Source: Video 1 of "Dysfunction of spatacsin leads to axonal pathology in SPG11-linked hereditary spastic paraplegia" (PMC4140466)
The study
The authors examine where spatacsin, the protein encoded by SPG11, is found in neurons and what it does there, using human neurons derived from patient and control stem cells and cultured mouse cortical neurons in which spatacsin is knocked down by siRNA.

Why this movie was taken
It is the knockdown (siSPG11) recording, paired with a control (siLuc) recording in Video 2. Neurons from E15 mouse cortex were cultured for 4 days, transfected with siSPG11 plus synaptophysin-mCherry, which labels synaptic vesicles (white here), and filmed live 16–24 h later by inverted fluorescence microscopy. One greyscale panel; the magenta arrow marks the anterograde direction (away from the cell body), upwards in the image. The methods give 1 frame per second for 10 min; the file has 601 frames but only about 301 distinct ones, so the true interval in this file is unsure. No clock or scale bar. The condition is taken from the file number and caption; nothing in the frames confirms it.

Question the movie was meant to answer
Do labelled synaptic vesicles move along the neurite, and if so how many, in which direction and how fast?

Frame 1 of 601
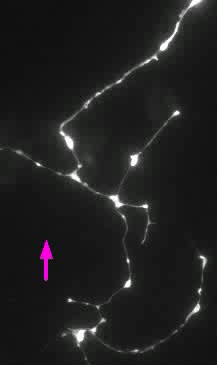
This branched neurite of a young mouse cortical neuron is a transport line for synaptic vesicle proteins. Synaptophysin, a vesicle membrane protein, leaves the Golgi in the cell body on small precursor carriers. In other neurons, kinesins (mainly KIF1A) take these carriers outward along microtubules, dynein brings some back, and many pause or switch direction before joining a presynaptic cluster. Spatacsin should be depleted here by siSPG11, so the recording probes whether this traffic needs it, directly or through the microtubule tracks and membrane sorting.

At the start, synaptophysin-mCherry is very unevenly distributed. It is concentrated in swellings along the shafts, at branch points and at several branch ends, while the thin segments between them hold faint label and a few small puncta. The large deposits are probably pooled vesicles and precursors, in forming presynaptic sites or stalled cargo, although wider neurite also holds more membrane and reporter overexpression can add to the load. Branch points are plausible pausing places because carriers must change tracks there. The small puncta in the thin segments are the best candidates for mobile carriers. The neurite looks continuous rather than fragmented, but one frame cannot show motion, and swellings alone cannot be blamed on spatacsin loss without the control.

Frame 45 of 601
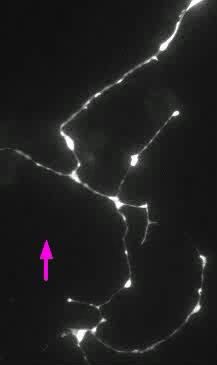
Transport in this arbor is partly running, in both directions, while most of the synaptophysin stays parked. In the thin neurite below the central branch point, a punctum advances toward that junction, anterograde by the arrow, covering most of its distance in the first few frames before it stalls well short. A run followed by a pause fits motor-driven transport better than diffusion; the stall could reflect motor detachment, opposing dynein or a track obstacle, which this view cannot separate. Far out on the long branch beyond the distal bend, another carrier slips outward past a small spur into the last swelling.

Inward traffic runs too. Along the curved lower neurite, two carriers travel from near its outer swelling toward its base, and in the short side branch near the lower branch point a punctum starts toward that branch point. These moves are retrograde, and probably dynein-driven, if both processes grow out from the main neurite.

The large varicosities and branch-point deposits stay in place, consistent with anchored or stalled pools. So any spatacsin depletion has not abolished movement; whether it reduces movement requires the control.

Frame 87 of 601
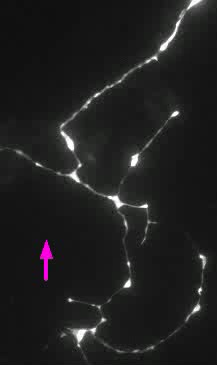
The stalled carrier below the central branch point now reverses, so the same cargo can travel both ways along this neurite. It hovers for the first half of the interval, edging slightly toward the junction, then runs back toward the next varicosity in a short burst and stops again before reaching it. The pause, directed run and second pause fit a switch in motor control. Probably dynein took over from kinesin on a carrier bearing both, although a change onto an oppositely oriented microtubule is possible if this neurite has mixed polarity.

Inward movement also shows elsewhere. On the curved lower neurite, one carrier keeps travelling toward the base and has nearly reached it, one of the longest paths so far. The punctum in the short side branch reaches the lower branch point, and beyond the distal bend a punctum leaves a small kink and makes a short backward run. An elongated deposit near the central junction shifts slightly backward late on, though bending of the neurite could contribute.

The large pools stay put. Retrograde movement therefore persists, but such reversals occur in healthy neurons and cannot be attributed to spatacsin loss.

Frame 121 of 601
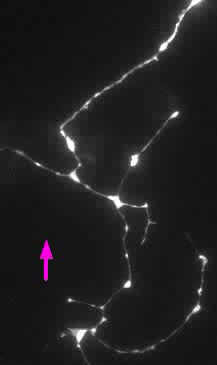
The carrier that had run backward now turns round again, so its motors are shuttling it along a short stretch of neurite rather than delivering it. It sits still at first, makes a small step toward the central branch point, then creeps on the same way, regaining only part of the ground it lost. This slow advance could reflect weak or intermittent kinesin pull, opposition from dynein, or a loose tether.

The elongated deposit ahead of it edges backward and becomes more compact, so the two cargoes approach each other. Opposite displacements on one thin neurite are hard to explain by the whole process sliding, although local bending remains possible.

Beyond the next branch point, outward delivery is clearer. Label draws out at the kink in the neck, and a carrier breaks away and runs into the swelling before the distal bend, leaving a punctum at the kink. In the branch leaving the junction sideways, part of the label at the sharp bend shifts back toward the junction and then starts to return. On the curved lower neurite, the inward carrier reaches the base.

The large pools hold their places. Traffic remains bidirectional and hesitant, and only the control can show whether that is unusual.

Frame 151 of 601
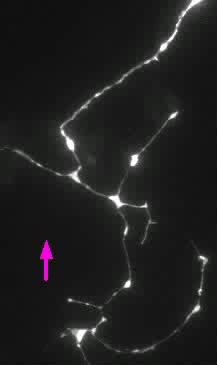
The shuttling carrier now makes a productive anterograde run and reaches the deposit ahead of it. After creeping at first, it jumps toward the central branch point, pauses partway, then covers the remaining gap in a second burst. The segment behind is left without a distinct punctum, and the deposit becomes longer on the side facing the arriving carrier. This stop-and-go advance fits kinesin regaining control. My earlier reading that the motors were shuttling rather than delivering it was premature, since the reversals ended in net outward progress. The carrier has probably been caught through tethering, crowding or a track obstacle; lying side by side, clustering and membrane fusion would look the same here.

The lower branch point sorts cargo into two paths. One carrier leaves it outward along the main neurite, stops short of the next varicosity and begins to drift back, while another moves out into the short side branch. Since label had arrived at this branch point from that side branch, it probably acts as an exchange site.

Beyond the distal bend, a punctum sets off backward toward the bend. The large pools remain in place.

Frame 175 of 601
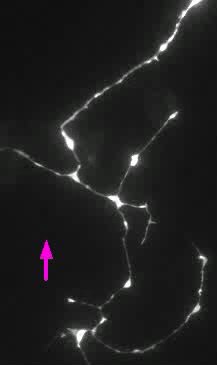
The central junction now passes synaptophysin cargo on into the side branch: a small carrier emerges from the junction's edge and heads toward the large swelling, which is anterograde by the arrow. Label lengthens out of the pool, becomes a distinct punctum that pauses just beyond, then advances most of the way to the swelling. Stop-and-go progress again suits kinesin pulling with interruptions. The junction's pool is therefore at least partly exchangeable rather than wholly anchored, although a carrier passing through it unseen would look the same. Arrival in the swelling cannot be confirmed.

Below the junction, the merged cargo holds still at first, then takes a short step toward the junction and settles again. My idea that the carrier had been caught at a fixed pausing site therefore needs softening, because the deposit itself can move on.

Elsewhere, the carrier in the short side branch reaches the tip deposit and joins it, and beyond the distal bend the inward punctum continues back until it becomes diffuse near the bend. The large swellings stay put. Traffic works on several segments, though in short, interrupted runs.

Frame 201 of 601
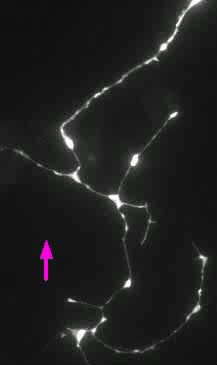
The cargo below the central junction resumes outward transport almost as a whole and then divides, so motors can still move material that had gathered there. Early on it runs through the remaining thin neurite almost to the junction, leaving its old stalling site nearly empty. It then stretches, and part of it returns to that site as a separate punctum while the rest stays just short of the junction. Kinesin probably brought the cargo forward and dynein or an elastic tether pulled part of it back, which favours a loose cluster of carriers over complete membrane fusion, although a tubule pulled apart would look similar.

Other carriers move as well. The one that had drifted back above the lower branch point runs outward into the next varicosity. Just beyond the distal bend a small carrier runs outward toward the next kink, while label concentrates at the outward end of the swelling before the bend. In the neighbouring branch, a punctum travels inward and stops close to the branch point.

The large pools persist. Repeated stalling near the central junction suggests a local barrier or track change there, but does not show a spatacsin-specific defect.

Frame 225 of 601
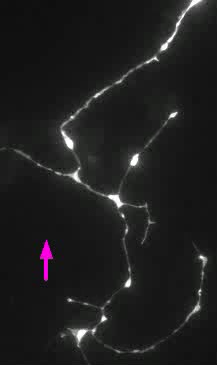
The swellings exchange cargo with the neurite around them, so these pools are not purely static stores. The label gathered at the outward end of the swelling before the distal bend detaches as a punctum, rounds the bend and moves on outward, a departure that suits kinesin. On the cell-body side, another carrier leaves the large pool's neighbourhood, crosses the lower branch point in a fast, nearly unbroken run and enters the thin neurite beyond. A punctum also protrudes repeatedly from the outward side of the varicosity, is lost in a drawn-out edge, then stands just beyond it, perhaps kinesin pulling against a tether or dynein.

In the short side branch, a small carrier separates from the tip deposit and moves in short steps toward the branch point. This is retrograde relative to that branch and probably dynein-driven, if its microtubules point plus-end outward. In the sideways branch, the deposit at the sharp bend thins, with faint label spreading back toward the junction.

The two cargoes below the central junction remain stalled, the rear one slipping back slightly. Branch points therefore are not uniformly impassable, which makes the central stall look local.

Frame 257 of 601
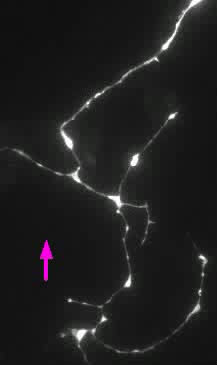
Transport now runs smoothly on the neurite beyond the distal bend, giving one of the clearest sustained anterograde runs so far. The synaptophysin carrier that left the swelling before the bend advances in nearly even steps through the first half of the interval, then slows and stops beside a small irregularity in the shaft, short of the next elongated deposit. Steady displacement fits continuous kinesin pulling; the stop could reflect tethering, an obstacle or motor release. A second carrier, farther out, runs past the next kink and pauses beyond it.

Traffic near the central junction is mixed. In the side branch, a small carrier leaves the large swelling and runs back to the junction's edge, probably by dynein. Below the junction, the leading cargo escapes its stall, moving early to the edge of the pool and stopping there without visibly entering, while the cargo behind gains little.

Lower down, the fast carrier that crossed the lower branch point reaches the varicosity. Small puncta then stand out beyond that swelling, so carriers are probably following, and one in the neighbouring branch returns outward. The large pools persist. Long runs and stalls coexist, so the motors remain capable of moving cargo.

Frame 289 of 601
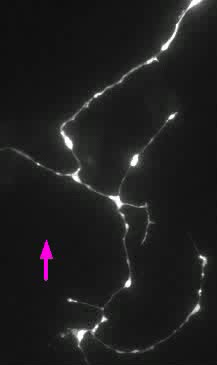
Carriers leave the varicosity outward while two earlier advances unwind, so net delivery here depends on a balance of opposing movements. The varicosity loses its pointed outward end and rounds up as a punctum becomes distinct just beyond it. That carrier waits, then creeps outward and stalls. One ahead of it runs on in quick short steps until it meets the rear cargo below the central junction, which brightens at the end, so the two have probably joined.

The leading cargo backs away from the junction's edge, so my description of it as having escaped its stall was premature. In the short side branch, the carrier that had approached the branch point returns almost to the tip deposit, probably as kinesin regains control or an elastic tether recoils.

Beyond the distal bend, outward progress resumes. The carrier that had stopped at the irregularity steps on into the elongated deposit. Farther out, label advances in faint steps from beyond the next kink and a deposit builds up by a small spur, probably from that carrier. Late on, new label also spreads outward from beside the large pool on the cell-body side. The large pools persist.

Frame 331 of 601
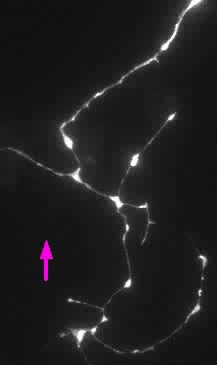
Retrograde transport now dominates just below the central junction, where the leading cargo runs back and joins the rear cargo. It steps away from the junction early, hovers close to the other punctum, then closes the gap at the end, leaving one brighter deposit where there were two. Dynein probably outcompetes kinesin here, although an elastic tether could have pulled it back. Separating and reuniting in this way again suggests a loose cluster of carriers rather than fixed fusion. Meanwhile, the carrier that had stalled beyond the varicosity resumes its outward run and stops just behind the reunited cargo.

The junction itself still feeds its outer branches. In the short branch leaving it sideways, faint label spreads out from the junction early on and synaptophysin then builds up at the sharp bend, probably because passing carriers pause there.

Beyond the distal bend, the deposit at the spur sends a carrier across the thin gap into the last swelling, so that stop was temporary. Late on, another carrier leaves the swelling before the bend and rounds it. The large pools persist, and cargo from below the central junction makes little net passage while traffic farther out continues.

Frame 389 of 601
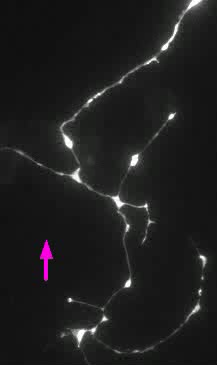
Outward transport dominates the outer branches, while the cargo below the central junction stays stalled. Beyond the distal bend, carriers from the swelling before it follow one another outward and close up, so they travel almost as a convoy. Their label reaches the irregularity where the earlier smooth run ended, brightens there, then edges toward the elongated deposit. Repeated stopping suggests a local tether or track feature at that site. In the side branch, small carriers also move outward into the large swelling, one early and one later.

In the short sideways branch, the synaptophysin held at the sharp bend thins out late, as label sharpens at the small spur farther along and the end segment brightens. Part of it has probably rounded the bend, which supports a temporary pause there rather than permanent storage; some also seems to spread back toward the junction. Movement toward the spur points down against the arrow, but it leads away from the junction and so is outward for this branch.

The reunited cargo edges back, absorbs the label trailing behind it, then returns to its stalling site. In the short side branch, a punctum leaves the tip deposit and ends up back within it. The large pools persist.

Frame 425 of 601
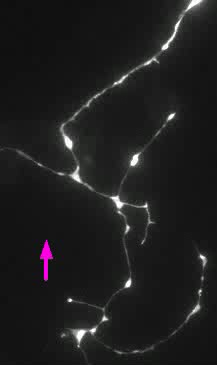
Outward transport now carries a large synaptophysin cargo along the neurite beyond the distal bend, one of the clearest long moves so far. The label that had edged up from the irregularity and the elongated deposit ahead of it start as two neighbouring puncta, then close into a single elongated body. This body advances slowly at first, fastest around mid-interval, then slows as it reaches the next small kink in the shaft, leaving its former position dimmer. I had treated the elongated deposit as a stopping place, but much of it was movable cargo. Several carriers probably travelled together, or one tubular carrier did, since it keeps its stretched shape; net kinesin pull fits this better than diffusion. Slowing at the kink again suggests local tethers or track features.

Below the central junction the reunited cargo stays stalled, while a small punctum becomes distinct between it and the junction, origin unclear. The large pools persist. Synaptic vesicle cargo can therefore still travel far in this presumably depleted neuron, but only the control can show whether such runs are rarer or slower.

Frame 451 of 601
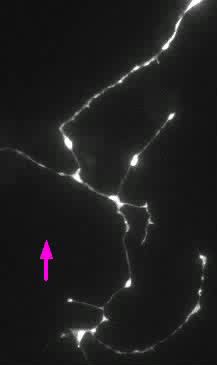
The large cargo beyond the distal bend now divides at the kink: its leading part travels on outward while a compact punctum stays behind. The body holds its place at first, then stretches outward around mid-interval, and a thin gap opens as the front portion runs most of the way toward the label near the next spur. This favours my earlier reading of several carriers travelling together over a single tubular one, although a tubule pulled apart by kinesin while its rear was tethered would look similar. The punctum left at the kink supports a local anchor or track feature there.

Below the central junction, the stalled cargo becomes drawn out toward the junction late on, perhaps the start of another outward attempt. The junction's own pool reshapes, with more label on the side facing the next branch point, so its vesicles are probably regrouping, but no departure can be followed. The large swellings persist.

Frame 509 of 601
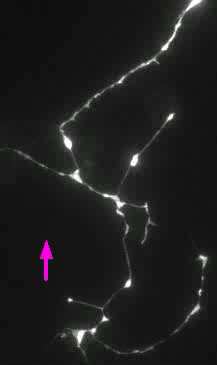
Motors now split the stalled cargo below the central junction and carry part of it up to the junction's edge. An elongated portion separates early from the rear label and advances quickly. It then hovers as a stretched body before shortening against the junction at the end. The rest stays near the old stalling site, which again favours a loose cluster, although a tubule pulled apart would look similar. Entry into the junction's pool is not resolved, and an earlier approach ended in retreat.

On the outward side, the pool extends early toward the next branch point and keeps a bright leading end, but nothing visibly detaches. This develops last interval's regrouping into a directed shift, probably by kinesin, though tethers may hold the vesicles back.

Beyond the distal bend, the leading cargo completes the longest outward journey so far. It reaches the label by the next spur, crosses the thin gap beyond and enters the last swelling. A punctum then emerges from the outward side of that swelling and moves on along the thick shaft; it is probably the same cargo, or part of it, passing through. The punctum left at the kink stays put. Onward movement is thus still selective.

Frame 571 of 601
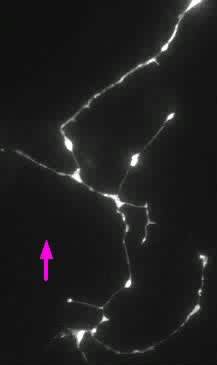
Dynein-like retrograde movement wins again below the central junction. The cargo that had reached the junction's edge backs away, stretches along the thin neurite, and ends drawn out close to the rear label. This second retreat strengthens the case that cargo there fails to enter the junction's pool, although a tether pulling it back remains possible. The pool's outward end stays extended without releasing a carrier.

Outward traffic runs better farther along. Beyond the distal bend, the punctum left at the kink sets off and advances in repeated short runs and pauses, reaching the next spur by the end, so the anchor I inferred at the kink was only temporary. Past the last swelling, cargo continues outward along the thick shaft until it is lost in bright label.

In the neighbouring branch, a punctum creeps inward almost to the branch point and then runs back out. In the sideways branch, label gathers near the tip early and then starts to edge back, so that delivery looks incomplete. The large side-branch swelling becomes notched, so its vesicles are probably regrouping in place.

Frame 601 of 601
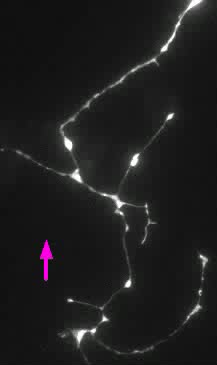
Outward pull regains the upper hand below the central junction, where the drawn-out cargo makes another attempt on the branch point. Its front edge stays close to the junction while its rear catches up, so the stretched body shortens in stages and ends as a compact deposit against the junction's edge, leaving the rear punctum in place. Kinesin probably gathers the cargo there, though elastic recoil of a tethered tubule could look similar. Entry into the pool is again not seen, and two earlier approaches ended in retreat.

Beyond the distal bend, the cargo that had reached the spur crosses into the last swelling, and label then moves outward past that swelling, probably the same cargo going through. In the sideways branch, the label near the tip moves back along the end segment and then fades, so that outward delivery was not lasting.

The large pools persist to the end. This presumably depleted neuron moves vesicle cargo both ways, with long runs beside repeated stalls; whether spatacsin loss reduces the number or speed of moving carriers needs counts against the siLuc control.

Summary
This neurite is a transport line. In other neurons, kinesin carries synaptophysin-bearing vesicle precursors outward, dynein brings some back, and many pause in clusters. Times are frame numbers because the true interval is unsure.

Most label sat in swellings and branch-point pools that persisted throughout, while smaller cargoes moved in interrupted runs. Below the central junction, one carrier advanced, reversed and then reached a deposit ahead of it (1–151). The merged cargo ran almost to the junction and split as part returned (175–201). The leading part reached the junction's edge by 257, retreated and rejoined the rest by 331. Part approached again by 509, withdrew by 571 and returned by 601, with entry never resolved. The junction did release a carrier into the side branch (151–175), and another came back from there to its edge (225–257).

Beyond the distal bend, transport was more productive. Carriers left the swelling before the bend (201–225, 322–375) and travelled outward; a large cargo passed the kink and spur and entered the last swelling by about 470, and the part left at the kink followed (515–577). Inward runs were clearest on the curved lower neurite (1–150). The lower branch point and several swellings also exchanged carriers. The system thus combined lasting stores with a mobile, bidirectional fraction.

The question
The movie answers this partly. Labelled cargo does move, in both directions. Tracing every branch through time gives roughly thirty outward and fifteen inward displacements, but many belong to the same cargo and some directions assume that side processes grow out from the main neurite, so this is not a count of vesicles. The longest outward path was the distal cargo (331–470); the longest inward one ran most of the curved neurite (12–100). Most label stayed parked.

Speed cannot be given without a scale bar and a secure interval; paces varied several-fold, from quick bursts to slow creeping. Nothing here confirms knockdown. The paired siLuc recording does not settle the comparison: it is much noisier, and only a few carriers can be traced there. Whether spatacsin loss reduces the number or speed of carriers requires kymographs across many neurons of both kinds.

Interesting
1. Cargo repeatedly approached the central junction from below but was not seen entering (187, 257, 509, 601), although other carriers crossed the lower branch point quickly (213–237). Microtubule ends, crowding or tethering could create a local barrier; vesicle precursors elsewhere pause at microtubule ends [PMC7873188]. I am confident of the approaches and unsure of the cause. Imaging labelled microtubule plus ends (EB3) with synaptophysin, at junctions in both conditions, would test it.

2. Cargoes joined and separated (151–201, 331, 407–451, 463). Loose clusters of carriers seem likelier than fused compartments, but tubules pulled apart by motors could look alike. My confidence is moderate. Super-resolution live imaging or correlative electron microscopy would distinguish these.

3. The tip deposit of the isolated side branch shifted gradually toward its large swelling (compare 1, 257, 601), which itself held still, so drift is unlikely. The branch end may be retracting, or the deposit may be moving back inside it. I am confident of the shift but not of its cause. A membrane or cytosolic marker, recorded in knockdown and control, would show whether the neurite itself shortens.

